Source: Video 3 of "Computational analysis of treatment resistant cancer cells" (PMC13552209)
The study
The author uses automated tracking of fluorescent microtubule plus-tip markers in living cells to measure microtubule dynamics, and asks how these relate to drug response and to regulators such as pVHL and GSK3.

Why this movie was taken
The text cites it where it introduces hTERT-immortalized retinal pigment epithelial (RPE-1) cells, which express wild-type pVHL. It has no caption; it is probably a control cell, but the exact condition (control vector, serum or starved) is unsure. Grey: GFP-tagged EB3, which binds growing microtubule tips and forms moving comets. Coloured lines are computer-generated overlays, already complete in the first frame. The colours are not explained; probably white is growth tracks, and green and red are inferred links between tracks (pauses and shrinkage), but which is which is unsure. Single panel, spinning-disc confocal, 100x objective; 125 frames, 0.5 s apart, about 1 min. No scale bar.

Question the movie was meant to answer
How do microtubule tips move in these cells, and can their growth, pauses and shrinkage be followed from the comets?

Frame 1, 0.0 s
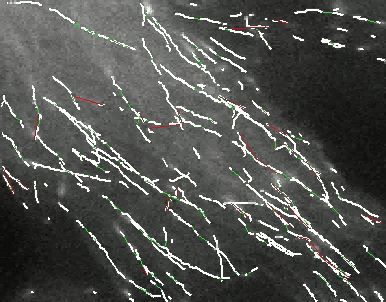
This RPE-1 cell is in interphase, with a microtubule array that is probably polarized along its long axis. Microtubules are polymers of αβ-tubulin whose plus ends switch between growth, pause and shrinkage, letting the array explore and remodel the cytoplasm. EB3-GFP recognises the nucleotide state of freshly added tubulin, so it gathers behind a growing tip as a short comet and is lost as the lattice matures or growth stops. Shrinking ends therefore carry no comet, and pauses and shrinkage must be inferred by linking a comet that vanishes to one that reappears along the same path. The movie tests how well that works in cells with wild-type pVHL; in renal cancer cells, losing pVHL speeds microtubule growth but weakens microtubule stability [PMC12080383].

The comets show as faint, elongated smears over a haze of EB3-GFP, probably mostly unbound and brightest where the cell is thicker, likely toward the cell body. The overlay already sums the whole minute, so it maps routes rather than present events: most growth paths run nearly parallel along the cell, several nearly superimposed, suggesting bundles or shared tracks. A few cross at steep angles, some perhaps through mislinking. A separate group in the dim area beyond the upper margin, set at another angle, may belong to a neighbouring cell. Several tracks meet at a bright spot near the top, which could be a nucleating centre or simply a bright comet. One frame cannot show growth direction or speed.

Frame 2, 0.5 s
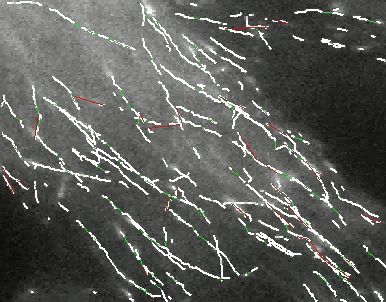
Some microtubules are probably lengthening away from the brighter cytoplasm, along the cell's long axis, by adding GTP-tubulin at their plus ends. A few EB3 comets, including two near the upper edge of the cell and one in the brighter cytoplasm, lie slightly further along the main track direction than half a second ago. Each step is small, near the limit of what two frames can resolve. In other cultured cells, plus ends grow at a few tenths of a micrometre per second, so roughly 0.1 to 0.2 µm, or a few hundred tubulin dimers, would be added in this time. The comet does not travel as a fixed particle: EB3 binds new lattice at the front and leaves as older lattice hydrolyses its GTP.

Comets look brighter than at the start, but the whole cell brightens by about a sixth in this half second, so no end can be said to have gathered more EB3. No pause or shrinkage can be identified yet.

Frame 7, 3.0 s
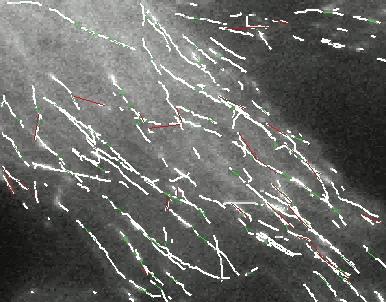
Several microtubules are now clearly extending away from the brighter cytoplasm, so direction no longer rests on barely resolved steps. On the side of the cell opposite the upper edge, two EB3 comets advance steadily along their tracks, and another further inside creeps forward more slowly, so ends in the same cytoplasm elongate at different rates. This orientation suggests that many plus ends point outward, supporting a polarized array. In the dim area beyond the upper margin, comets run almost the opposite way, back toward this cell, which fits a neighbouring cell with its own array. Without a scale, I cannot give speeds.

A comet nearing the lower cell margin lengthens and bends at its outer end. Either one microtubule is being deflected, or two ends on a shared route overlap. Around 2 s, a comet emerges at the start of a growth track in the inner cytoplasm. Nucleation, rescue or a tip rising into focus could each explain it.

The bright spot at the top moves outward along the track that begins there while losing about half its contrast, so it is probably a growing plus end rather than a nucleating centre. No individual pause or shrinkage can be verified.

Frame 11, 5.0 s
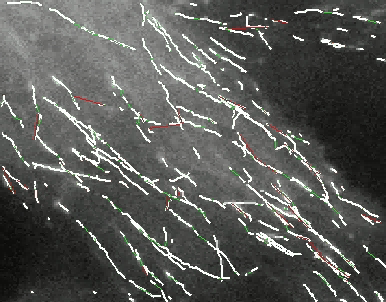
Two microtubule ends that shared a route toward the lower margin now part company. The bent EB3 patch resolves by 5.0 s into two comets: one has turned onto the drawn track and the other stays on the oblique line toward the cell edge. One microtubule cannot carry two separating caps at a single plus end, so the bend marks a fork between two ends, perhaps where one is deflected by the cortex or steered along another filament.

In the inner cytoplasm, two ends creep outward, one near the start of its track and one in mid-cell. A neighbouring comet slows almost to a stop by 4.5 to 5.0 s. The whole frame also dims at 5.0 s, and most of the comet's apparent weakening then goes with it. This is a possible pause, not a proven one: a tip tilting out of the focal plane would also seem to slow. Toward the lower edge, another comet brightens at the beginning of a track; nucleation, rescue or entry into focus remain possible.

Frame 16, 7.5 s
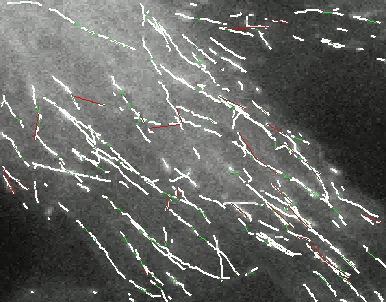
Microtubule ends keep elongating at uneven rates, while one inner end shows what looks like a true slowdown. The comet that had almost stopped by 5.0 s stays in place and its EB3 falls to less than half by 6.5 s, measured against the cytoplasm beside it. Frame-wide flicker cannot explain that. Growth has probably paused and the cap is decaying; in other cells EB3 leaves ageing lattice within about 2 s [PMC8606533]. Loss of focus remains possible.

In mid-cell, by contrast, a comet advances steadily outward with nearly constant contrast. Its apparent dimming around 7.0 s and return at 7.5 s follow the brightness of the whole image, not a change in its cap. In the inner cytoplasm, the comet that began near its track's start has moved steadily outward. The one that brightened toward the lower edge has also advanced, so it marks a growing end.

At the lower-left fork, the end on the oblique route grows on toward the cell edge, away from any drawn track, so the tracking missed it. Its partner on the drawn track advances more slowly after the turn. No shrinkage can be confirmed.

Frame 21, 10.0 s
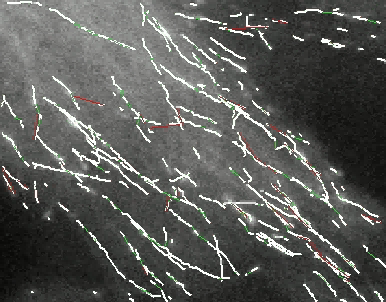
At least one microtubule end has slowed or stopped growing, while neighbours keep elongating. The mid-cell end that had advanced steadily nearly halts from about 8.0 s, close to where its drawn track ends. Its EB3 fades gradually over the next two seconds but a weak comet remains at 10.0 s, and other comets stay bright. Halting first and fading afterwards is what cap decay on a paused or slowly growing end would give; a shrinking end would lose its comet and leave the spot. A tilt out of focus is less likely but not excluded.

In the inner cytoplasm, a comet on the dense group of parallel tracks stays bright and creeps outward, consistent with sustained, slow growth. Nearer the lower edge, another is brightest around 8.0 s beside short, linked tracks, after a clear outward run, and then barely advances, so this end may also be slowing.

Near the lower-left margin, the end on the oblique route still moves toward the cell edge with a bright comet, at about half its earlier rate. It is probably meeting resistance as it nears the cortex.

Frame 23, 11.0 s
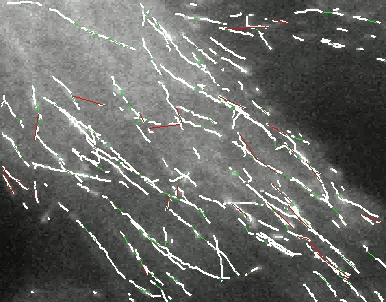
Microtubule ends keep elongating, and those reaching the cell margins do so more slowly. Near the lower-left margin, the growing end inches on toward the cell edge, and by 11.0 s its EB3 forms an oblique streak pointing along its direction of travel. Having followed this comet from the fork, I read the elongated patch as EB3 spread along fresh lattice behind the tip.

In the inner cytoplasm, the comet on the dense parallel tracks stays elongated and inches outward, so slow growth there continues. Along the upper margin, a bright comet reaches the outer end of a drawn track and still moves outward, though more slowly than a few seconds before. That end is probably nearing the cortex, where contact might stall it or turn it. Several inner-cytoplasm tracks also brighten, but so does the surrounding haze, so these are not secure new growth events. No shrinkage can be confirmed.

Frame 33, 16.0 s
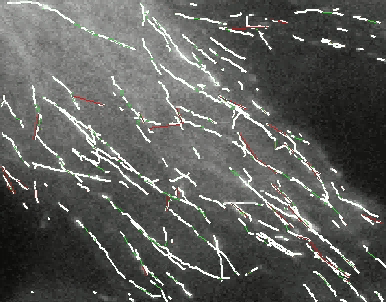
Several microtubule ends kept adding tubulin for most of these five seconds, so growth here can be persistent. The end first seen as the bright spot at the top now advances along its curved track near the upper margin in fairly regular steps. From about 13 s a new comet appears at that same site, and by 16.0 s another lies ahead on the same group of tracks. Successive plus ends therefore follow a shared route, perhaps a bundle. Further out along the cell's long axis, two more comets also progress outward.

Ends at the edge behave differently. The comet at the upper margin passes the end of its drawn track and slows to well under half its earlier rate by 16.0 s, keeping much of its EB3. Near the lower-left margin, the end also creeps more slowly, with its comet still clear. Both fit growth hindered near the cortex while enough tubulin is still added to keep a cap. In cultured fibroblasts too, growth rates fall near the cell edge [PMC6698575]. No shrinkage is seen.

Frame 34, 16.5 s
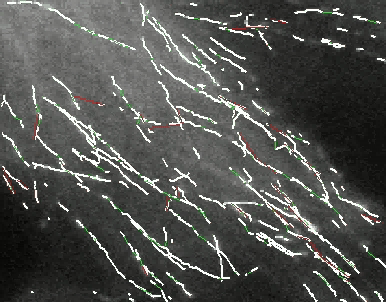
The microtubule array does not visibly reorganise in this half second, and its ends go on growing. The haze of EB3-GFP dims by about a sixth across the cell, and the comets dim in the same proportion, so their contrast with nearby cytoplasm hardly changes. The dark area outside the cell dims too. A uniform loss of this kind points to the illumination or exposure, not to a cellular response or a change of focus, which would blur the comets more than the haze. Loss of EB3 from plus ends would not explain it either: as caps decay, the protein returns to the soluble pool, so comets should fade while the haze stays level or rises slightly.

Taken together, the ends that can be followed still advance along their tracks by a small mean step, no smaller than in the half seconds before. A pause or shrinkage has to be judged by a comet's contrast with nearby cytoplasm and its later return; none can be called here.

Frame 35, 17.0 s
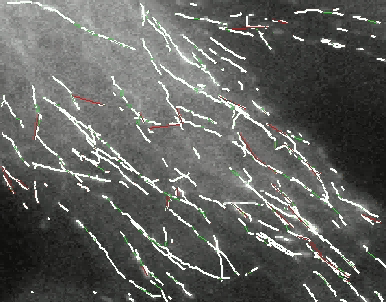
The microtubule array shows no reorganisation in this half second, but the EB3-GFP haze recovers across the cell. The recovery supports the reading that the dimming at 16.5 s came from illumination or exposure: bleaching would not reverse, and a cell cannot make or destroy that much EB3 in half a second. Massive release from plus ends is also unlikely, because the comets brighten in step with the haze.

Growing ends still occupy the outward bundle and the dense parallel tracks of the inner cytoplasm. Any single advance is too small to trust, but on average the ends move outward by the same small step as in the previous half second, so growth ran on undisturbed through the flicker. Faint streaks become clearer in the thick cytoplasm beyond most drawn tracks. They may be EB3 on microtubules at another depth, which would mean the tracking misses some ends there, but they appear with the general brightening and are not evidence of new growth or rescue.

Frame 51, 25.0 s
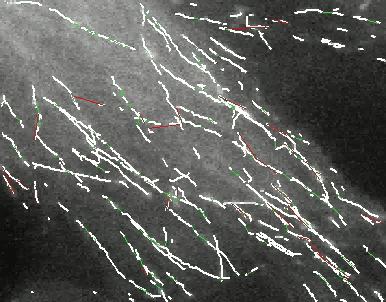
Several microtubules grow persistently outward over these eight seconds, and one shows how tracking can split a single growth run. The second comet to appear at the top moves quickly toward the cell periphery, crosses a gap between two separately drawn tracks by 21.0 s and is still advancing at 25.0 s, though several times more slowly. This fits continued tubulin addition at a changing rate, with detection lost briefly, rather than a pause. Another end makes a long, steady run through the thick inner cytoplasm. Plus ends therefore leave or pass through the top site repeatedly, although this does not prove nucleation there.

Along the upper-margin bundle, a comet already advancing before 17 s stretches into a long streak by 21.0 s and passes the crowded junction by 25.0 s. A third creeps out of the central cluster.

At the margins growth dies away. The comet at the upper margin almost stops by 18 s and then fades. The lower-left end slows further, halts by about 21 to 22 s and loses most of its EB3 by 24 s. Slowing before fading suggests that growth stalled at the cortex and the cap then decayed; what the bare ends did next is invisible.

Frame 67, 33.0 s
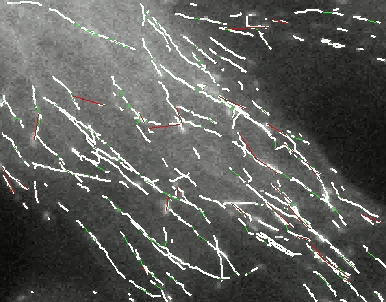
Microtubule ends go on growing outward, and two now bear on what the inferred links mean. Nearer the cell's axis, a comet that has been growing outward since early in the movie advances along a path where a red link overlies growth tracks, covering most of that link between about 23 and 33 s. Another end, just inside it, crosses a second red link outward from about 20 to 29 s. Both ends are plainly growing, so if red means shrinkage, these links must refer to other microtubules or join the wrong comets.

Along the curved upper-margin bundle, an EB3 comet creeps outward, slowing between about 28 and 32 s. By 31.5 s there is signal on the green link beyond. EB3 retained there fits slow growth rather than shrinkage, although overlapping ends could look the same.

On the lower bundle, a comet moves slowly outward with others behind it, again suggesting a shared route. Another grows across an undrawn gap between tracks, and a faint patch drifts along the upper cell edge untracked, so tracking misses some growth. No individual shrinkage is confirmed.

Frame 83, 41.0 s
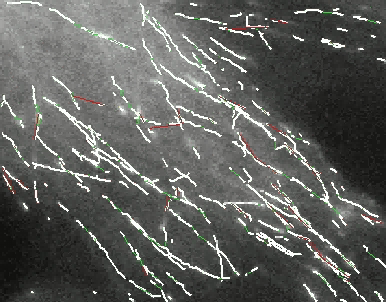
One microtubule end gives the clearest pause so far. The end that crossed the red link near the cell's axis runs outward until about 37 s, then its EB3 stays at one place, at the start of a green link, through 41.0 s. A comet that stays visible without advancing fits a pause or very slow growth with some cap being renewed, and suits green as pause. Near the crowded junction another comet has likewise held still since about 37 s. Other comets keep moving, so drift or general defocus does not explain either.

On the curved upper-margin bundle, EB3 speeds up along the green link after 33 s and broadens into a large patch near the cell margin by about 35.5 s. The patch drifts outward and dims by 41.0 s. A second comet enters it from the margin side, so at least two ends overlap there, perhaps gathering near the cortex.

Closer to the margin, a comet is bright at the cell edge at 37.0 to 38.5 s, then fades. In mid-cell, a comet creeps from a red link toward a growth track nearer the lower margin, and another crosses an undrawn gap. Shrinkage still cannot be confirmed.

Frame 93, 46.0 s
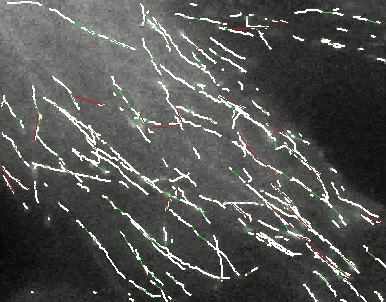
Two paused microtubule ends now behave as a pause predicts. Near the cell's axis, the stationary comet stays in place until about 44 to 45 s while its EB3 weakens, then signal reappears slightly further out at 46.0 s. Just inside the crowded mid-cell junction, an EB3 patch that had held still starts moving again at about 42.5 s, advances obliquely through an undrawn gap and reaches the linked tracks there by about 46 s. This is growth the overlay missed. The two ends are visible at the same time at either end of one red link, so if that link joins them it joins different microtubules.

In the thick inner cytoplasm, a comet keeps moving outward along a green link. It dims by 46.0 s but is still there, so a green link can also bridge continuous growth with broken detection, not only a pause.

Near the lower-left margin, a compact comet emerges by 42.5 s where earlier ones faded and creeps toward the edge, so it is a slowly growing end rather than an aggregate. The broad patch at the outer upper margin persists until about 45 s. Shrinkage remains unconfirmed.

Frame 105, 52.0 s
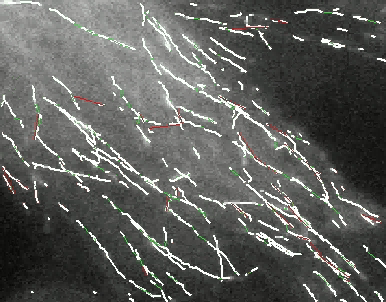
A microtubule end completes a sequence of growth, pause and renewed growth. The comet near the cell's axis, halted until about 45 s, moves off from the same place along its green link and onto the growth track beyond by 52.0 s. The simplest reading is one end that regained its cap and resumed elongating, though a second microtubule starting there cannot be excluded.

In the inner cytoplasm, a comet already growing for several seconds passes a green link at about 45 to 46 s and runs along the adjoining growth track, reaching its outer end by 51 s. There it halts and weakens by 52.0 s. That green link therefore covers growth rather than a pause.

Closer to the upper margin, another comet moves outward along its track toward a red link, reaching a point just before it at 52.0 s. What follows could test that link. In mid-cell, the end that left the junction grows past its drawn track into an undrawn gap, again suggesting missed growth. The lower-left end creeps toward the edge while its comet fades, as earlier ends did there. No shrinkage is confirmed.

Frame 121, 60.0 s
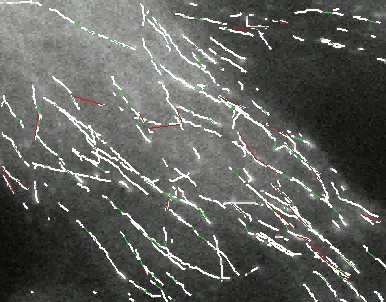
Microtubule ends keep elongating, and the test of a red link shows growth along it. The EB3 comet approaching the link reaches its start by about 55 s, carries on outward along it and slows, with its EB3 weakening from about 57 s until only a faint trace remains near the link's far end. This end was growing, then slowing, where the link is drawn, so here a red link again does not report shrinkage of the end that can be seen. EB3 at the outer end of a neighbouring track at 56 to 57.5 s belongs to another comet that had been advancing along that track.

In the inner cytoplasm, the end that halted at its track's outer end stays there without advancing and dims until 58 to 59 s, which fits a pause with a decaying cap.

On the bundle leading to the upper margin, a comet remains bright and advances outward, as expected while tubulin addition keeps pace with GTP hydrolysis. Near the cell edge, EB3 brightens at the end of a growth track by 58.5 to 60 s, so an end may be growing toward the cortex there. Broad, diffuse patches in mid-cell come and go; they may be ends out of focus.

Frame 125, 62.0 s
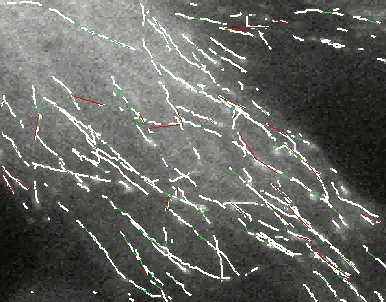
Microtubule ends are still adding tubulin as the recording stops. In the inner cytoplasm, the end that halted near 51 s regains a bright EB3 comet by 60 to 60.5 s and lies just past its track's outer end at 62.0 s. Return of the comet at the place where it faded suggests a pause of several seconds followed by renewed growth, and shows that a track's end need not mark catastrophe. Several comets near the upper margin and in mid-cell also look sharper at 62.0 s, probably partly through focus, so their brightening does not establish new growth.

Over the minute, most directed runs in this cell, 144 of 163 followed, go outward along its long axis, as expected of a polarized array, while those beyond the upper margin run the opposite way in what is probably a neighbouring cell. Single ends can grow for half a minute or more, at rates that change several-fold. A few ends hold still, lose EB3 and then resume, which fits pauses. Shrinkage stays an inference, because uncapped ends are invisible here and growing comets were seen along red links. This one cell cannot show what pVHL contributes.

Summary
In this interphase RPE-1 cell, microtubules lengthen by adding GTP-tubulin at their plus ends. EB3-GFP binds this fresh lattice and leaves as it ages, so a comet reports growth, while a paused or shrinking end goes dark. Most directed runs in the cell, 144 of 163 followed, went outward along its long axis, supporting a polarized array; comets beyond the upper margin ran the opposite way, probably in a neighbouring cell. Growth could be very persistent: one end near the cell's axis ran outward from about 1 s to 37 s, and another crossed the thick inner cytoplasm from 14 s to the end. A few ends stopped with their comet still visible, lost EB3 and resumed (axis, about 38 to 46 s; mid-cell junction, 37 to 42.5 s; inner cytoplasm, 51 to 60 s), as pauses would. Ends nearing the cell edge slowed and then faded, at the upper margin (12 to about 24 s) and repeatedly at the lower left (8 to 24 s and after 42 s). At 16.5 s, cell and background dimmed together and recovered by 17.0 s while comets kept advancing, so this was not a microtubule response.

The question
Partly. Growth can be followed well: comets move mostly outward, often for tens of seconds, at rates that differ between ends and change several-fold within one run. I cannot give speeds without a scale. Pauses can be followed when a comet holds still, fades and moves on from the same place; three ends did this, though a second microtubule on the same route or a change of focus is hard to exclude. Shrinkage cannot be verified, because uncapped ends are invisible. Growing comets passed outward along red links (about 20 to 36 s and 55 to 61 s), so if red means shrinkage, some links join different microtubules. Green links covered one pause but also continuous growth, and several growth runs were drawn in pieces or missed. One cell without comparison says nothing about pVHL.

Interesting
1. Successive comets use the same routes: three ends left the site at the top in one minute, and two ends shared a path to a fork near the lower margin before parting by 5.0 s. New microtubules may grow along existing ones, or single microtubules may regrow repeatedly. I am fairly confident of the shared routes, but not of the cause. Imaging EB3 with labelled tubulin at super-resolution would count microtubules per route.

2. Ends slow as they near the cell edge yet keep a comet for seconds before it fades. Cortical resistance or capture could explain this. Confidence in the slowing is moderate, in the cause low, since thinning of the cell and focus also change there. TIRF imaging with an adhesion or CLASP marker, followed by CLASP depletion, would test capture.

3. One end can change its rate several-fold within seconds (top comet, 19 to 27 s) while its neighbours do not. Local regulators, lattice contacts or mechanical resistance could act on single tips. Confidence is moderate, because tilted growth looks slow in projection. Fast volumetric imaging with calibrated tracking would separate tilt from true speed; perturbing GSK3 could then test local control.

